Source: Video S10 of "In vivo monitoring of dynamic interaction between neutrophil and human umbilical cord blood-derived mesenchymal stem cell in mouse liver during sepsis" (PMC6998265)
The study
The authors inject human umbilical cord blood-derived mesenchymal stem cells (hUCB-MSCs) into a tail vein of mice, give lipopolysaccharide (LPS) 24 h later to model sepsis, and use two-photon intravital imaging to watch host cells and the injected cells in the liver of living, anaesthetised mice.

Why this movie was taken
It is one of a set of close views of neutrophils and hUCB-MSCs in the inflamed liver of LysM-GFP+/- mice given hUCB-MSCs and LPS. Green is GFP, which the paper reads as neutrophils; red is CellTracker CMTPX, loaded into the hUCB-MSCs before injection. Vessels are not labelled. Single panel. By the methods, imaging begins about 6 h after LPS (0.5 mg/kg), with one image stack every 60 s (1 µm steps, 40 µm depth). The printed clock runs from 00:00:00 to 01:22:00 (h:min:s). Scale bar 30 µm.

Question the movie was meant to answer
How do neutrophils move and distribute themselves over time, relative to the hUCB-MSCs and to one another, in the LPS-treated liver?

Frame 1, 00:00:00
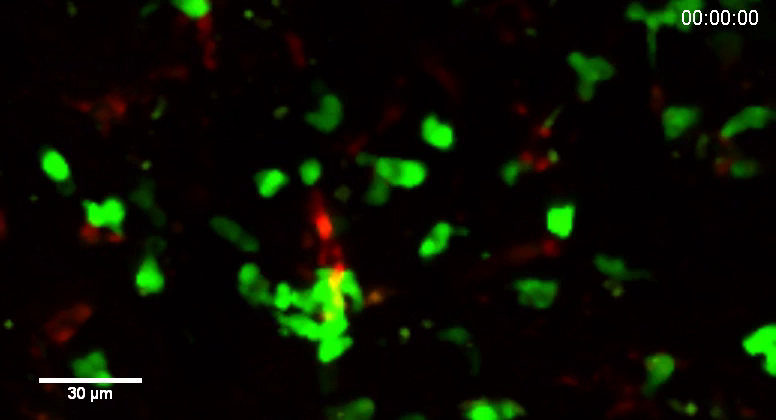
This is the sinusoidal bed of a living mouse liver, narrow capillaries where slow blood brings leukocytes against endothelium and resident Kupffer cells. In other work, neutrophils arrest in sinusoids without rolling; in endotoxaemia CD44 binding to hyaluronan dominates that arrest and is also needed for cells to spread and start crawling [PMC4330908]. Clustered neutrophils can recruit one another with LTB4, a process called swarming [PMC7372224]. LysM-GFP marks neutrophils most brightly, but monocytes and some macrophages may account for the dimmer cells. The experiment asks whether hUCB-MSCs, lodged here for about a day before LPS, shape where neutrophils go.

About 6 h into inflammation, recruitment is already well advanced. Dozens of GFP cells are scattered through the tissue, some rounded, others elongated or with tails, shapes that suggest crawling or confinement in sinusoids. Several have already massed into a clump about 25–30 µm across at one end of the brightest CMTPX-labelled body. The authors' three-dimensional view of what appears to be this time point shows neutrophils cupped around that end at its own depth, so the overlap is probably real contact. Many other CMTPX-positive pieces are small and dim, and many have few neutrophils nearby. Infused MSCs are often short-lived, and label in the liver can be debris or phagocytosed material [PMC3458305], so even the bright body need not be an intact living cell. One frame cannot show whether it attracted this cluster or merely lies within it.

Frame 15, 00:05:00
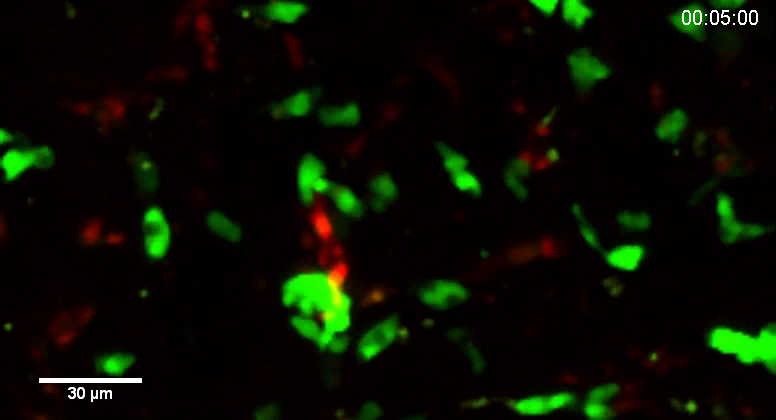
The cluster around the bright hUCB-MSC is contracting into a tighter neutrophil aggregate, which the authors mark "early phase" at 4 min. Loose arms and outlying cells draw in within about 4 min, leaving a rounded, partly ring-shaped mass about 20–23 µm across around one end of the CMTPX body. That body barely moves, so the neutrophils are rearranging around a stationary cell. At least two others approach from the tissue beside the cluster, covering roughly 27–33 µm at about 5–7 µm/min, and a small group now meets the MSC's opposite end. This would fit local chemoattractants released by clustered neutrophils, the MSC or nearby damaged cells, but no signal is measured.

Attraction is not general. One neutrophil leaves a small CMTPX-positive fragment within 2 min, and others travel elsewhere. Another, at first beside the end of a second CMTPX-labelled body, crawls away while its knob-like rear stays fixed from 2 min, so a thin tail is drawn out behind it and still anchors it at 5 min. Its front advances before its rear lets go, as expected if adhesion there is slow to release.

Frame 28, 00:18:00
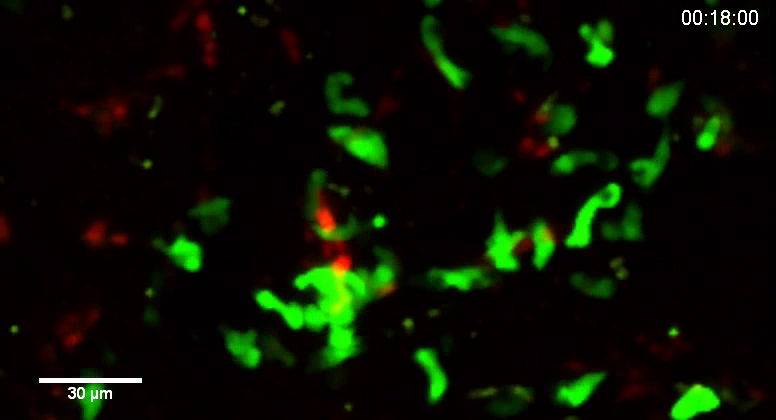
The neutrophil aggregate at the hUCB-MSC is dynamic. It stays compact until about 9 min, roughly 20 µm across, becomes lobed by 11–14 min, then opens by 18 min into a branched mass about 40 µm wide with a chain of cells reaching sideways. The neutrophils probably keep crawling over one another, held by shared cues and weak adhesion. The chain could be cells leaving or newly joining, since individuals cannot be separated inside the mass.

The group at the MSC's opposite end breaks up without wholly leaving. One slender neutrophil appears to slide about 20–25 µm down the MSC's flank and reach the aggregate by 12–13 min, so the MSC's own surface, or the sinusoid it occupies, can serve as a route in. Another stays just beyond the tip. Inside the aggregate, the CMTPX-labelled process of the MSC thins from a thick column to a thread ending in a bead, while the exposed body stays bright. The process may be retracting or being worn away.

A second CMTPX-labelled body, bare at 5 min, also shows turnover. One neutrophil touches its end near 9 min and has moved off by 11 min. Between 16 and 18 min two neutrophils close in from opposite sides at about 6–7 µm/min and overlap it, through local attraction or simply intersecting sinusoids.

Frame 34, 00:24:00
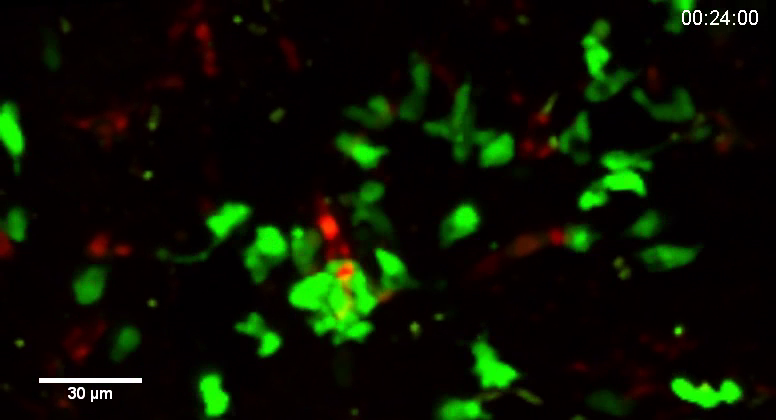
The aggregate at the main hUCB-MSC sheds neutrophils and re-compacts, so it behaves as a persistent focus with exchanging members. At least one cell from the sideways chain peels away by 20 min, which suggests the chain was mainly departing cells, and another leaves the opposite flank. By 21–24 min the remaining core is again a dense mass about 25 µm across around the same end of the CMTPX body. Something local probably still holds it: neutrophil-derived signals, the MSC, or damaged tissue.

Contact at the second CMTPX-labelled body proves transient. Both neutrophils separate by 20 min, exposing an elongated, stationary body; one travels about 35 µm away in 6 min, near its approach speed. A dimmer neutrophil then reaches one end by 22 min and remains there at 24 min. MSC contact alone therefore did not arrest these cells or seed a cluster here. Near the main aggregate, one neutrophil trails a tail over 15 µm long, perhaps because its rear releases adhesion slowly.

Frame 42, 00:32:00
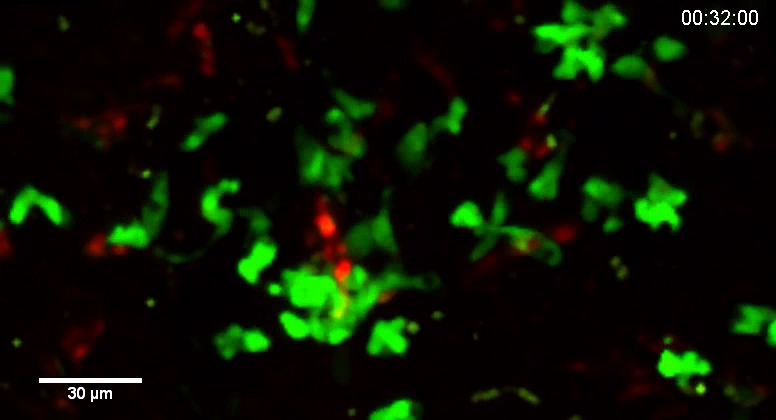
Neutrophils keep trading places in the aggregate at the main hUCB-MSC, which persists but loosens again. Around 27–28 min its margin spreads several micrometres along the CMTPX body, then withdraws by 29 min. A bright neutrophil arriving from nearby tissue at roughly 5 µm/min contacts the aggregate at 29 min. By 31–32 min the core is lobed, and one cell has separated from its opposite flank. Repeated compaction and loosening suggests that local attraction and adhesion hold these cells only weakly.

A second neutrophil cluster, about 25 µm across, has assembled elsewhere by 31–32 min, without a bright CMTPX body at its centre. A visible MSC is therefore not required for clustering here; neutrophil-derived signals, a damaged cell or a sinusoidal junction could be responsible, although label below detection is possible.

At the second CMTPX-labelled body, slender neutrophils again overlap its middle by 31–32 min, without building a compact aggregate.

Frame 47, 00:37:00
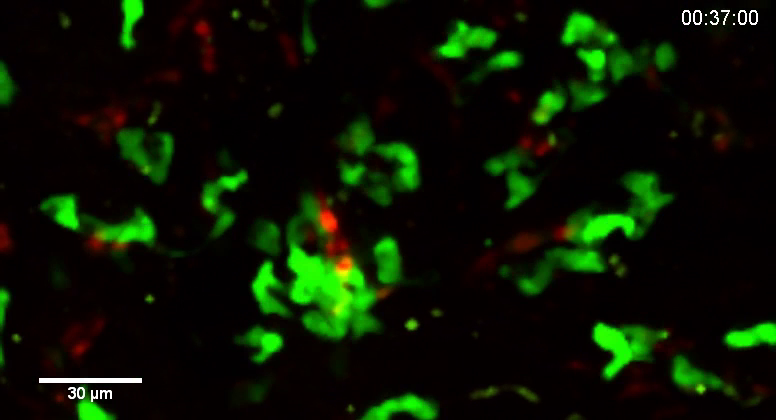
The aggregate at the main hUCB-MSC keeps its place while its edge cells shift, but the second cluster, which had no bright MSC, comes apart. By 33 min its neutrophils are separate cells. One crawls well away by 36–37 min, while most of the others stay loosely grouped where they were. That cluster was either a weak swarm without a sustained signal or a chance meeting in the sinusoids.

At the MSC, one bright neutrophil curves toward the flank at roughly 3–6 µm/min, elongates along it by 36 min and merges with the mass at 37 min. Another stretches out of the margin farther from the MSC, its tail still linked at 36 min, but at 37 min it is still close beside the mass. A third crawls away below. Gain and loss nearly balance, probably because a persistent local cue offsets weak adhesion.

The second CMTPX body loses its mid-body cover by 37 min, just as a bright neutrophil reaches one end. Elsewhere, a neutrophil covers about 40 µm in 3 min, roughly twice the usual pace, passing a labelled fragment without stopping, so responsiveness or local cues differ widely between cells.

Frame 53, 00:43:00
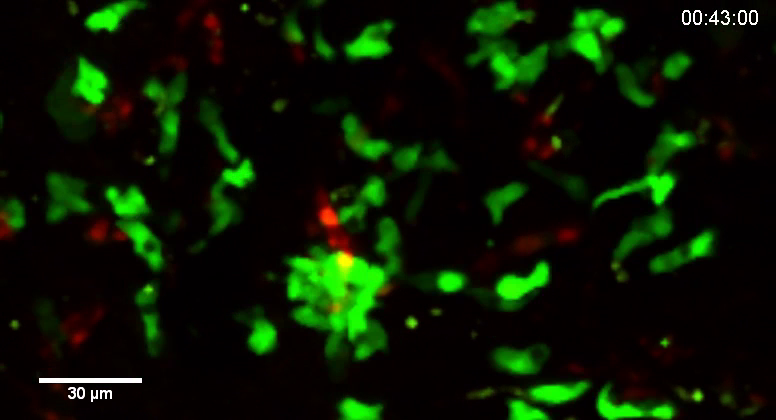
The aggregate at the main hUCB-MSC goes through another loosening and recompaction. Its lobes spread at 38–40 min, including the curved cell on the flank, then draw in by 42–43 min to a dense mass about 30 µm across, still centred on the same end of the CMTPX body. Cells beside the MSC string down its flank at 40–42 min. One neutrophil then appears to move outward from that side with a dim trailing process, so this stream may supply members while others leave.

Another bright neutrophil travels about 33 µm toward the aggregate at roughly 5–6 µm/min but remains about 30 µm short, so whether it is being recruited is unresolved. A cell only about 10–15 µm from the mass hardly moves and does not join, so proximity alone is insufficient.

The loose group where the second cluster formed gathers again, into a patch about 25 µm across at 42 min that is already opening at 43 min. Repeated gathering near one place without a bright MSC suggests a weak local cue or a busy sinusoidal junction.

At the second CMTPX body, the end contact lasts through 39 min and is gone by 40. The departing neutrophil curves away, drawing out a tail over 20 µm long, probably through slow rear detachment in a bending sinusoid.

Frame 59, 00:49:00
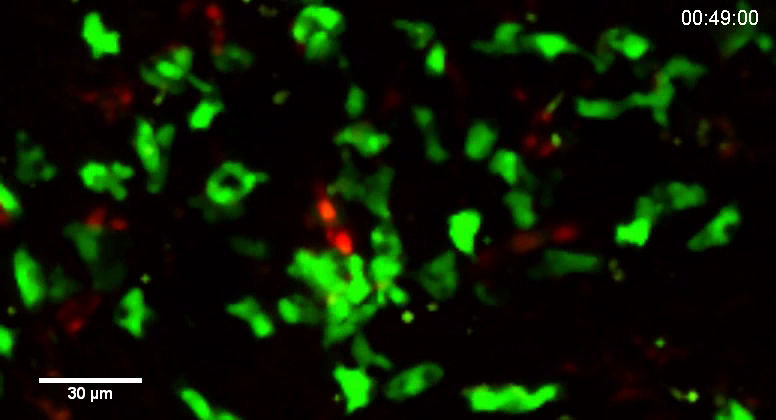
The main hUCB-MSC itself shortens. From about 43 to 48 min its lower bright part draws some 3–4 µm toward the upper part, their spacing falling from about 14 to 10 µm, so that end pulls out of the neutrophil mass and is left exposed. The CMTPX thread running on into the aggregate fades and breaks, leaving a faint bead among the neutrophils. Label elsewhere keeps its brightness, so bleaching is not the explanation. The MSC could be retracting, dying back, or losing a process to the neutrophils; no departing neutrophil here visibly carries CMTPX.

The aggregate loosens at the same time. A bright cell stretches from the margin away from the MSC at 44–46 min, stays linked by a narrow neck, and is about 20 µm away by 49 min. Another slides down the MSC flank and merges with the side of the mass by 46–47 min, supporting the idea that this stream supplies members.

The bright neutrophil that seemed to approach was not recruited. It met the outbound cell at 44–45 min; after they overlapped, one bright cell curled into a U and turned off between the two labelled bodies, about 30 µm from the main MSC. Their identities blur there, but a contact-induced turn or a sinusoidal branch could explain it.

The second CMTPX body stays mostly bare, and the loose group without a bright MSC disperses.

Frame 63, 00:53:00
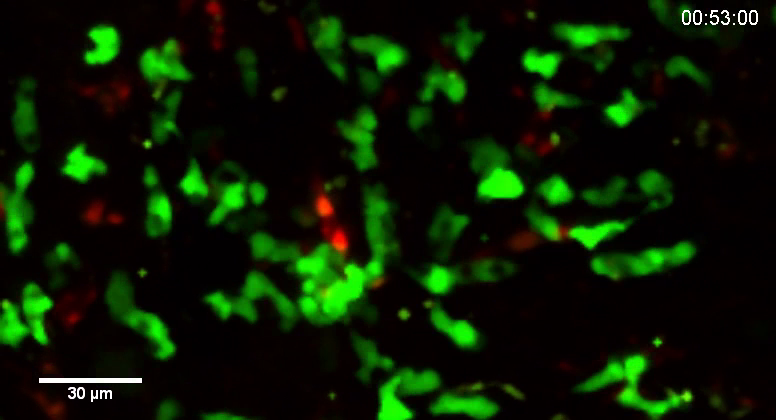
The main aggregate recompacts after its loosening phase, again by shedding edge cells around a core that stays put. Its lobed mass narrows from about 35 µm to 25 µm by 53 min, still against one end of the unmoving hUCB-MSC. A bright neutrophil beside its margin at 50 min crawls outward at roughly 5 µm/min, and a side chain linked to the mass at 51 min later separates. On the opposite flank, neutrophils also stretch outward, so tightening of the core need not mean net recruitment.

The second CMTPX body regains neutrophils. One slides onto its end by 52 min, while a brighter cell advances its front about 14 µm from the opposite side, trailing a thin tail, and reaches the same end by 53 min. Repeated visits there could reflect a weak local cue or simply a shared sinusoid. Another bright neutrophil extends a limb close to this body at 51 min, then withdraws it and moves away; the limb could be a probing protrusion or a late-detaching rear.

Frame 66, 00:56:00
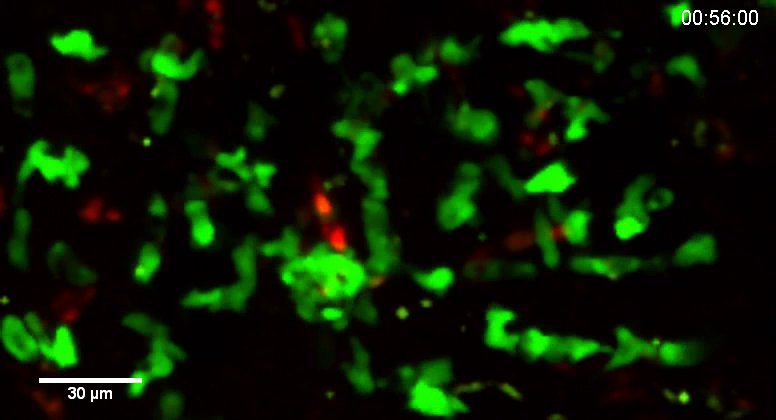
The second CMTPX-labelled body is being visited and left in rapid turns. The bright neutrophil that had just reached its end reverses: its thin point faces the MSC by 54–55 min and its body retreats about 10 µm by 56 min. It has probably repolarised, forming a new front on its old tail side. A neighbour takes its place at 55 min, while the dimmer cell thins and slides across the body, perhaps at another depth. Repeat visits without growth argue against a strong arrest signal here.

The main aggregate instead stays compact and rounded, about 25 µm across, beside the stationary hUCB-MSC, though neutrophils still abut its flanks.

Away from any bright MSC, a loose group elongates toward a neutrophil travelling at roughly 4–5 µm/min the opposite way. With a cell emerging at the far end, they form a row over 60 µm long, more consistent with traffic lining up in one sinusoid than with a radial swarm.

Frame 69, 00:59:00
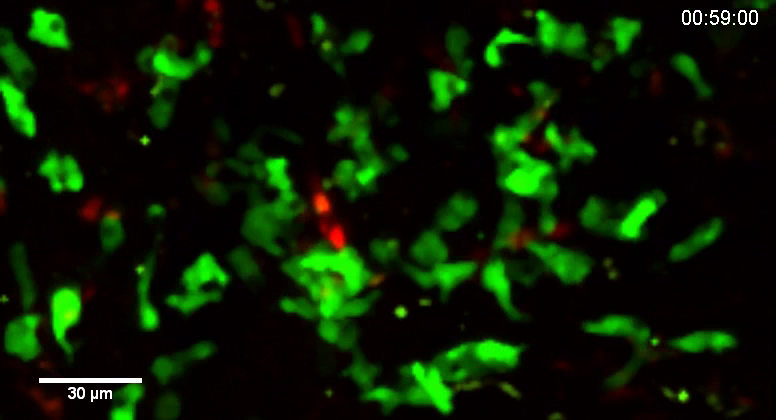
The row of neutrophils away from any bright MSC proves to be short-lived traffic. It breaks by 57 min, and its members take different routes, which fits cells sorting at a sinusoidal branch better than a swarm. One sends a thin limb toward the second CMTPX-labelled body at 58 min, then its cell body follows about 15 µm within a minute, leaving a trailing tail, as expected if the front anchors before the rear releases. Others stream the opposite way and merge into an elongated group by 59 min.

At the second body, the bright neutrophil slides off its end while dimmer, slender cells cross it from above, so exchange continues. Nearby, neutrophils gather around a bright cell and small CMTPX fragments; whether they share a cue or just a junction is unclear.

The main aggregate loosens again, its far margin splaying into lobes, and the column along one flank breaks up and draws back by 57 min. The core still stays beside the stationary hUCB-MSC, supporting a local anchor.

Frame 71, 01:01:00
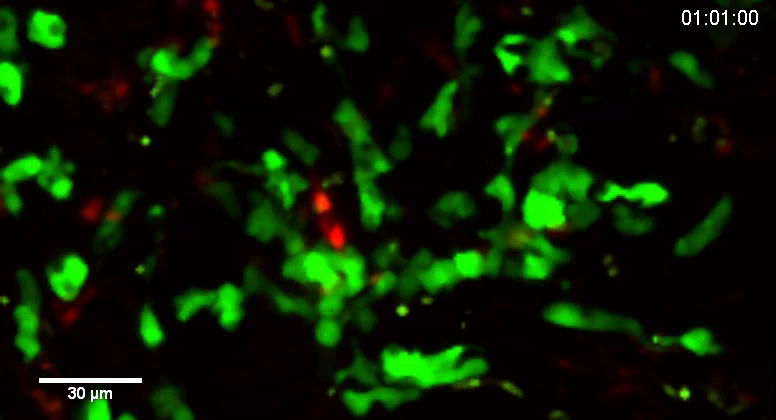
Neutrophil traffic condenses around the second CMTPX-labelled body, while the main aggregate draws back in. A bright neutrophil beside the second body crawls about 10 µm in 2 min and rounds up against the body's outer end, with dimmer cells packed behind it. Another rounds up at 60 min, then stretches toward this group. A cluster about 20–25 µm across has formed, though given the earlier turnover here it may not last; local neutrophil signals or crowding at a junction could explain it.

The neutrophil whose limb reached toward this body retracts its tail by 60 min, then moves away toward the main MSC. It joins a row of cells spanning much of the gap between the two bodies, probably confined to one sinusoid, although overlapping depths could mimic a chain.

The main aggregate's splayed lobes shorten while its core stays against the stationary hUCB-MSC. A column along the MSC's flank extends about 10 µm beside it, perhaps renewing supply.

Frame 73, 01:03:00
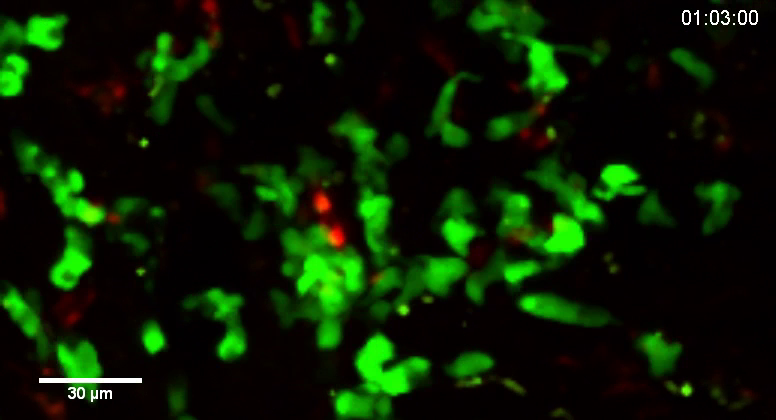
The cluster at the second CMTPX-labelled body starts to come apart, as its earlier turnover suggested. Its bright neutrophil crawls about 9 µm along the body's outer end, while the dimmer cells behind it stretch into a strand. They briefly touch a bright neighbour at 62 min, but by 63 min that cell has folded up separately. Close packing therefore did not produce a stable swarm here.

The row between the two bodies also opens. One bright neutrophil extends a limb sideways at 62 min, then brings its body about 9 µm into that path by 63 min, as if leading with a new front, perhaps into a side branch.

At the main hUCB-MSC, the aggregate persists but becomes more lobed, spreading slightly along the body's flank. Elsewhere, a compact group lengthens into a file whose leader, moving at roughly 6 µm/min, overlaps a CMTPX-positive fragment. Guided traffic along a sinusoid or attraction to the fragment could explain this.

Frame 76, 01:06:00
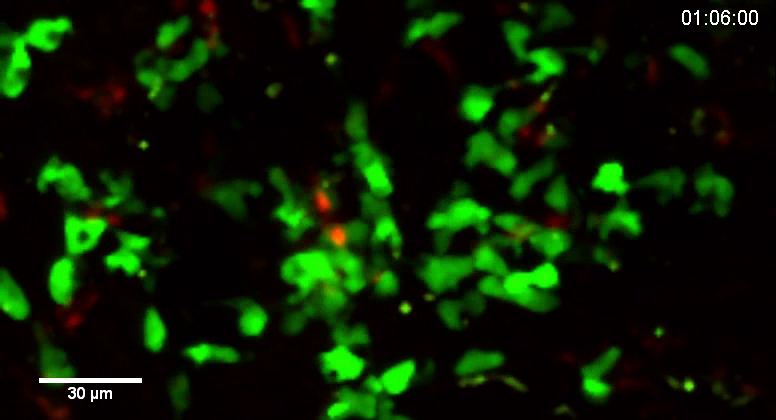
Neutrophils keep gathering loosely around the second CMTPX-labelled body without fusing into a stable aggregate. Its bright outer-end neutrophil leaves, crawling about 15 µm in 3 min until it overlaps an elongated cell sliding in from the side. Slender, dimmer cells still cover the body, while a neutrophil from the tissue above pulls in its long tail by 64 min and advances roughly 14 µm toward the group. Arrivals replace departures, so a diffuse shared cue or converging sinusoids fit better than firm arrest on this body.

Elsewhere, the file leader crosses the CMTPX-positive fragment and continues at about 6 µm/min, favouring guided traffic over attraction for that cell. Yet another neutrophil comes up against the fragment, and one more follows from below, so a local cue is not excluded.

At the main hUCB-MSC, the aggregate persists as neutrophil signal again overlaps the near end of the body, probably cells spreading over it. A neutrophil from a nearby bright group nears its far margin, while its neighbour separates.

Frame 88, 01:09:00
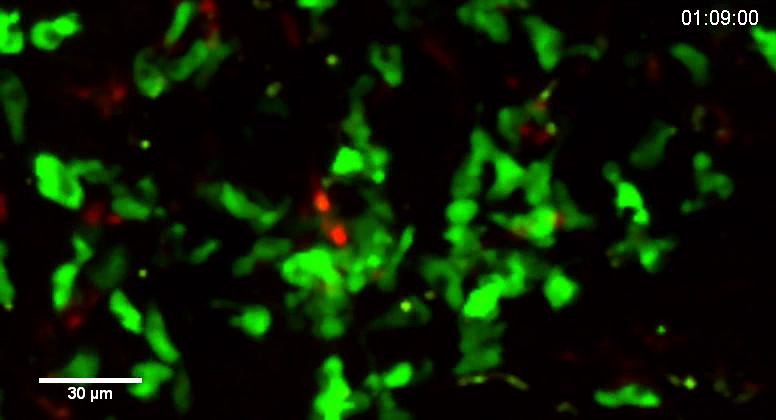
The neutrophil aggregate at the main hUCB-MSC persists while cells around it keep changing places. The authors label it "late phase" at 68 min, more than an hour after their "early phase" mark, and it still holds a core about 25 µm across at the same end of the stationary CMTPX body. Neutrophils thin out over the near tip, exposing it again, and others leave one flank, while a bright cell rounds up about 10–15 µm from the opposite end. The cell approaching from below stretches but stays separate. Long persistence with turnover supports a lasting local cue, though its source remains unknown.

Between the two bodies, neutrophils join by 68 min into a branched column over 50 µm long, outlining dark gaps that may be hepatocytes between sinusoids. The bright cell that left the second body appears to crawl roughly 13 µm into this column, while another neutrophil overlaps that body by 69 min. Such a layout suggests crowding along connected vessels more than a radial swarm, but attraction could also be feeding it.

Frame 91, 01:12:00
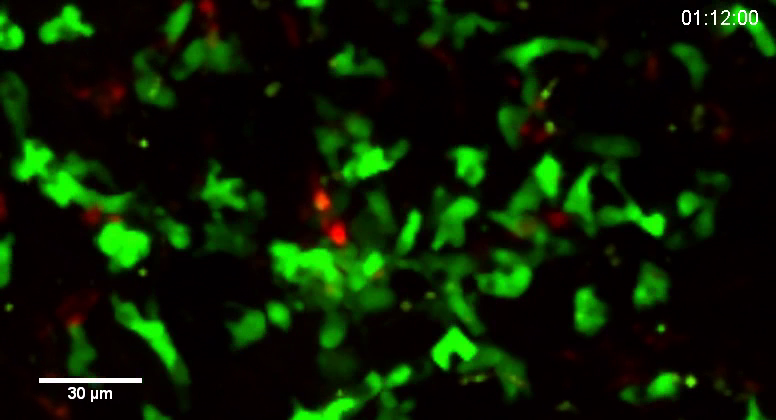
Neutrophils disperse from the branched column between the two bodies, so that gathering was temporary traffic rather than a growing swarm. Gaps open through it by 71–72 min, and a bright cell at its lower end crawls out about 15 µm in 3 min, going from two-lobed to sharply bent, perhaps as it probes or negotiates a branch. The second CMTPX-labelled body loses its bright neutrophil too: that cell slides off at roughly 5 µm/min and exposes one end, while a dimmer cell still overlaps the other. Contact again fails to arrest it.

Beyond this body, a neutrophil moves forward while its knob-like rear stays put, drawing a thin tether to about 20 µm by 72 min, the clearest sign yet of slow rear release.

At the main hUCB-MSC, the aggregate flattens and a cell separates below, but its core holds. The rounded neutrophil near the opposite end spreads away rather than joining.

Elsewhere, neutrophils line up past a CMTPX fragment by 71 min, then break into two groups, leaving it largely uncovered.

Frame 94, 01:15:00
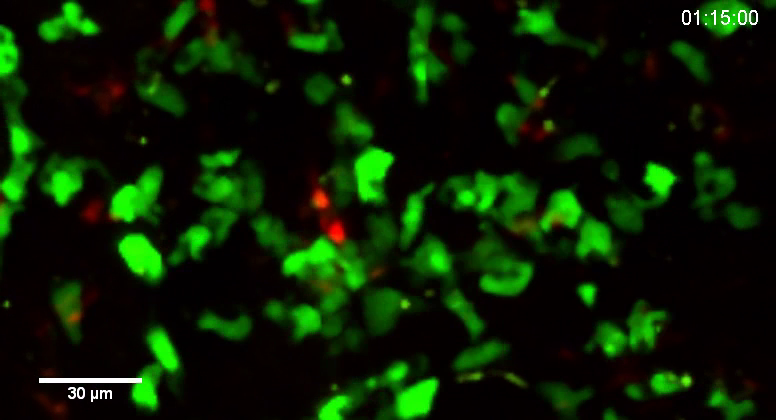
Neutrophils return to the second CMTPX-labelled body soon after leaving it. A bright neutrophil crawls about 10 µm onto the exposed end and curves over it by 74–75 min, while others gather beside the opposite end. Loss and re-gain within minutes again suggest a weak cue or shared sinusoid, not stable arrest.

Beyond this body, the tethered neutrophil's connection is gone by 74 min, yet its rear knob stays behind as a separate dim piece. My reading of slow rear release was therefore incomplete: the cell may have shed its rear, or the knob may be another cell. A small bright piece appearing at 74 min behind another neutrophil could likewise be shed material or a cell entering the imaged depth.

The bent neutrophil straightens and leaves at about 6 µm/min, consistent with it having negotiated a turn.

At the main hUCB-MSC, the core narrows to about 25 µm as flank cells separate. A bright neutrophil near its opposite end compacts without joining.

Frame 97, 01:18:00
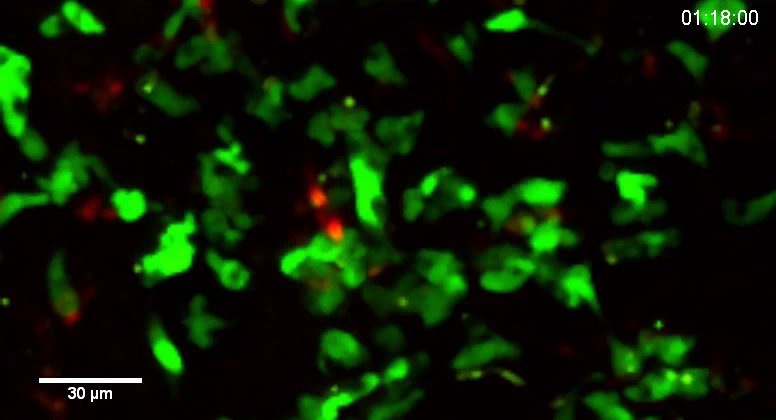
The aggregate at the main hUCB-MSC keeps its core, about 25 µm across, while neutrophil traffic turns back toward it. The bright neutrophil near the opposite end, which had compacted without joining, stretches along the MSC's flank to over 20 µm, and its leading end nears the aggregate margin by 78 min. It may be following a local cue or simply the sinusoid. Beside the aggregate, dimmer cells gather into a loose group, while a cell below rounds up separately.

At the second CMTPX-labelled body, the overlying neutrophil slides to the side next to the other cells, so exchange continues. Nearby, a neutrophil moves about 14 µm and unites with the small bright piece by 77–78 min. That weakens my idea that it was shed debris; it may have been the cell's own anchored front, though contact with another cell is possible. A thin tether now runs toward neutrophils below.

A different response appears at a small CMTPX fragment: a dim neutrophil that had settled there stays on it throughout 75–78 min, the label showing through its body. It could be engulfing the fragment or resting above or below it, but it lingers while nearby cells keep moving. Elsewhere, one bright neutrophil leaves its partner at about 5 µm/min and meets another, a pairing without a bright MSC.

